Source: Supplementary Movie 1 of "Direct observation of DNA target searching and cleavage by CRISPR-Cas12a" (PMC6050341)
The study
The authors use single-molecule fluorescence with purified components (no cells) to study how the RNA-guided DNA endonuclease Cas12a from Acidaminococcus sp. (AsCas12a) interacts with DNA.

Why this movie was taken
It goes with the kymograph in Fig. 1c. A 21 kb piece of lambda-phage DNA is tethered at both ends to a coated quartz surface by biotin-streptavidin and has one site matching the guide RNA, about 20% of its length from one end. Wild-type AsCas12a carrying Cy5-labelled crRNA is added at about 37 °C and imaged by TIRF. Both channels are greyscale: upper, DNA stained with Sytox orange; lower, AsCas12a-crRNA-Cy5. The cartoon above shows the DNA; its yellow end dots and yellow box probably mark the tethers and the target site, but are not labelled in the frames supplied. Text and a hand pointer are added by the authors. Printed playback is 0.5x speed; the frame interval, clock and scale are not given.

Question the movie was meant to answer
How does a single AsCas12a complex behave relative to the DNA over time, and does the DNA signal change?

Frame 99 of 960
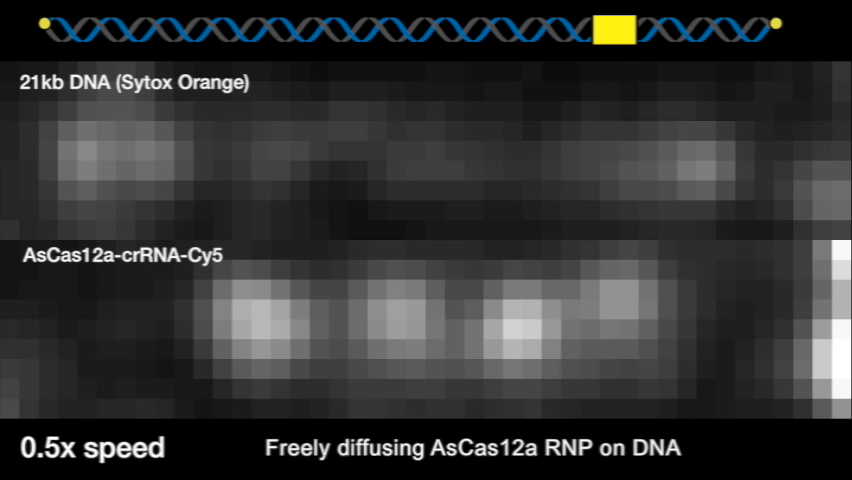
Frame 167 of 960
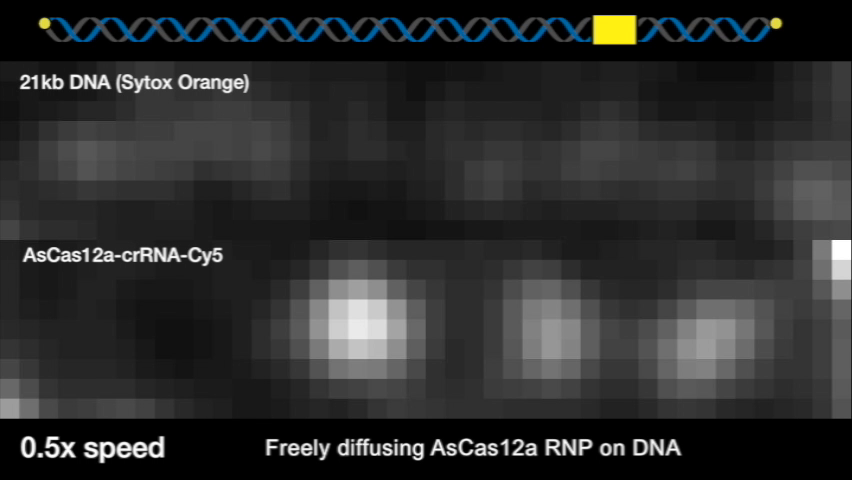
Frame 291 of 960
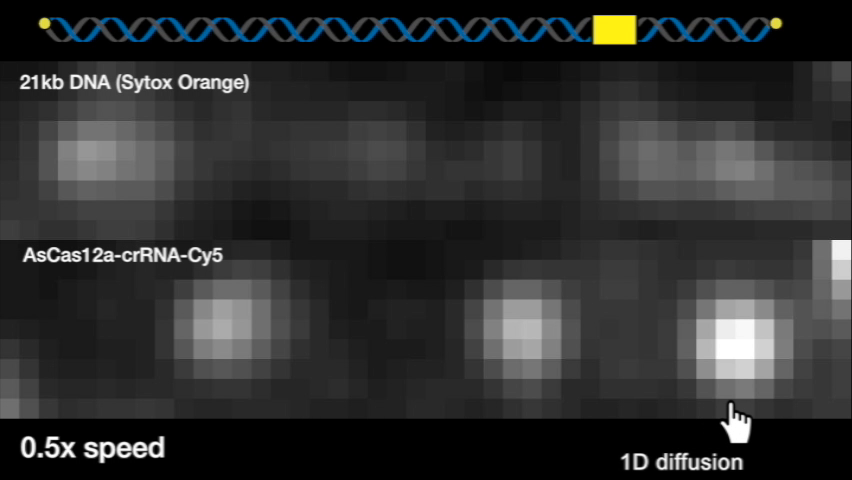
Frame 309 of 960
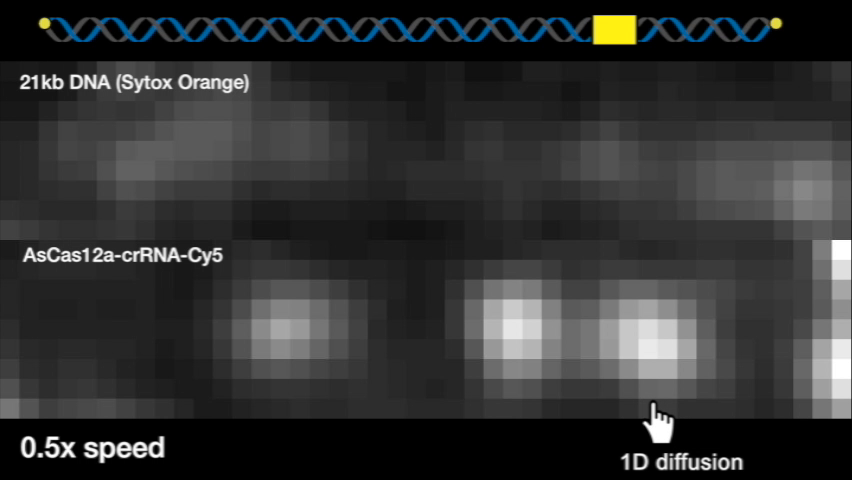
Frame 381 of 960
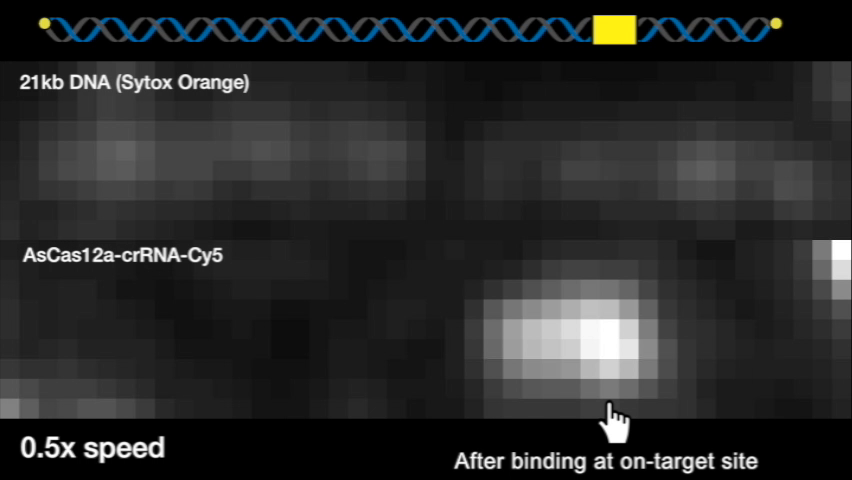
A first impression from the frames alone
One non-target position repeatedly holds AsCas12a, including a much later visitor beside the target occupant. Seen: Cy5 lies at nearly the same place on the long arm at frames 82, 110, 219-309 and, partly merged with the target signal, 328-381. At frame 573, after the site had been empty in sampled frames from 409 to 546, a bright spot lies there again while the target is occupied. After DNA release (791-955) no Cy5 appears there, so a sticky patch of surface is unlikely. Inference: a local sequence feature (partial guide match or PAM-rich stretch) probably slows or traps complexes. The background describes only one matching site and does not mention such pauses.

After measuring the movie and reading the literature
Cas12a stalls for seconds off its target
On the one DNA molecule filmed, labelled Cas12a complexes that otherwise slide sat nearly as still as a target-bound one for about 1.6 and 2.7 seconds at the same spot, about 2.8 thousand base pairs from the target; the cause was not tested.

The tests that would show a sequence trap could not be run: no lambda sequence, no second tether, no second guide. What follows is one DNA molecule in one movie.

Cas12a finds its target partly by diffusing along DNA. Here free complexes jump 1.5-1.9 native pixels per 0.1 s frame. At 26.4 px on the long arm, about 2.8 kb from the target, a spot instead stays put at frames 61-133 (16 raw frames) and 239-381 (26 raw frames, about 2.7 s). In the second stay its steps are 0.27 px, against 0.25 px on the target. Free diffusion at the measured rate essentially never looks so still. It is not identical to target binding: its scatter is larger, especially across the DNA (0.30 versus 0.20 px), and it is dimmer.

So the first reader saw a real arrest, but 'repeatedly' needs narrowing. Only 2 of 7 non-target pauses are at this place. Both belong to an early episode in which the spot left, fused with other complexes and came back; one molecule or several cannot be told. The stays agree within 0.1 px, yet among seven pauses some pair would do so by chance about one time in six (my arithmetic). Of three later visits, none clearly holds. The visitor of 573 is at 26.1, 21.7, 26.0 and 25.6 in frames 0.66 s apart, and the full-rate kymograph wavers. The 671-675 visitor goes on to about 23.

DNA or glass is also open. Nothing remains there after release, and held and target spots wobble together (r = 0.48 along, 0.69 across, n = 14). But stage jitter and fit cross-talk were not controlled, and the post-release window is short.

The likeliest cause, at about 45%, is a short guide match next to a PAM. That is inference. It fits the paper's short-DNA data, where partial matches dwell for seconds, and a modest rise in PAM density and landing counts near this position.

Fig. 1c plots the end of the hold without comment, and the passages I searched discuss no off-target pauses. The nearest paper opened, PMC8653695, reports Cas12a arrested off target on highly stretched lambda DNA but diffusing at low force. What is left as new is small: a seconds-long arrest without applied force, on one tether. Dwell histograms over the authors' other tethers, aligned by orientation, would settle it.

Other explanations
1. Transient arrest not tied to a sequence, or a molecule-specific state (misfolded or aggregated RNP), returning to the same pixel by chance: about 30%. For: pauses elsewhere, no clear hold in 3 later visits, possibly one molecule throughout. Against: the two longest runs agree within 0.1 px.
2. Place set by the tether, not the sequence (DNA touching or catching on the surface): about 20%. For: one tether cannot separate the two; smaller co-movement tests lack a jitter control. Against: nothing there after release, but that window is only about 3.6 s and lacks DNA to deliver RNPs; y fluctuation is larger than the target's, not smaller.
3. Crowding against the target occupant: about 5% for the early hold, which began at 61, long before the target filled at about 315. For the 569-617 visitors it is a fair reading, and visitors within about 4 px fuse with the target spot, so resolved ones pile up near 25-27 px (inference).
4. Frozen or repeated frames: excluded; the authors' pause at about 253-281 was counted once.

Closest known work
PMC8653695 (opened), the nearest: Cas12a on force-stretched lambda DNA. Same: Cas12a ceases to diffuse and stays at off-target sites, at high force. Differs: at low force the few off-target molecules are described as diffusing. Left as new: a seconds-long arrest on DNA not put under external force, on one molecule.
PMC6050341 (source, opened): Fig. 4c, partial-match dwell of dAsCas12a on short duplexes; not seen during 1D search.
PMC5027287 (opened): Cas9 bound-state lifetimes of about 0.5-16 s with short seed matches; other enzyme, short DNA.
PMC12618267 and PMC13561865 (abstracts only): transcription factors dwelling on clustered or degenerate motifs.

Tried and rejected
Continuous slow diffusion at the free rate: rejected by step size and simulation. Frame 573 as an independent repeat: not upheld. Subtracting the mean target profile to recover hidden visitors: helped at 605-617 but over-subtracts between about 26 and 36 px, so no occupancy peak is claimed. Sequence match: not possible without the lambda sequence. Omitted frames: view_frames shows only kept ones. Tether calibration from DNA ends after release: coiled ends are biased inward, so the distance may be off by a few hundred base pairs. A jitter control from a spot fixed on the glass was not made; the only one fitted, at the right end (860-955), is itself mobile (SD 0.52 and 0.99 px).

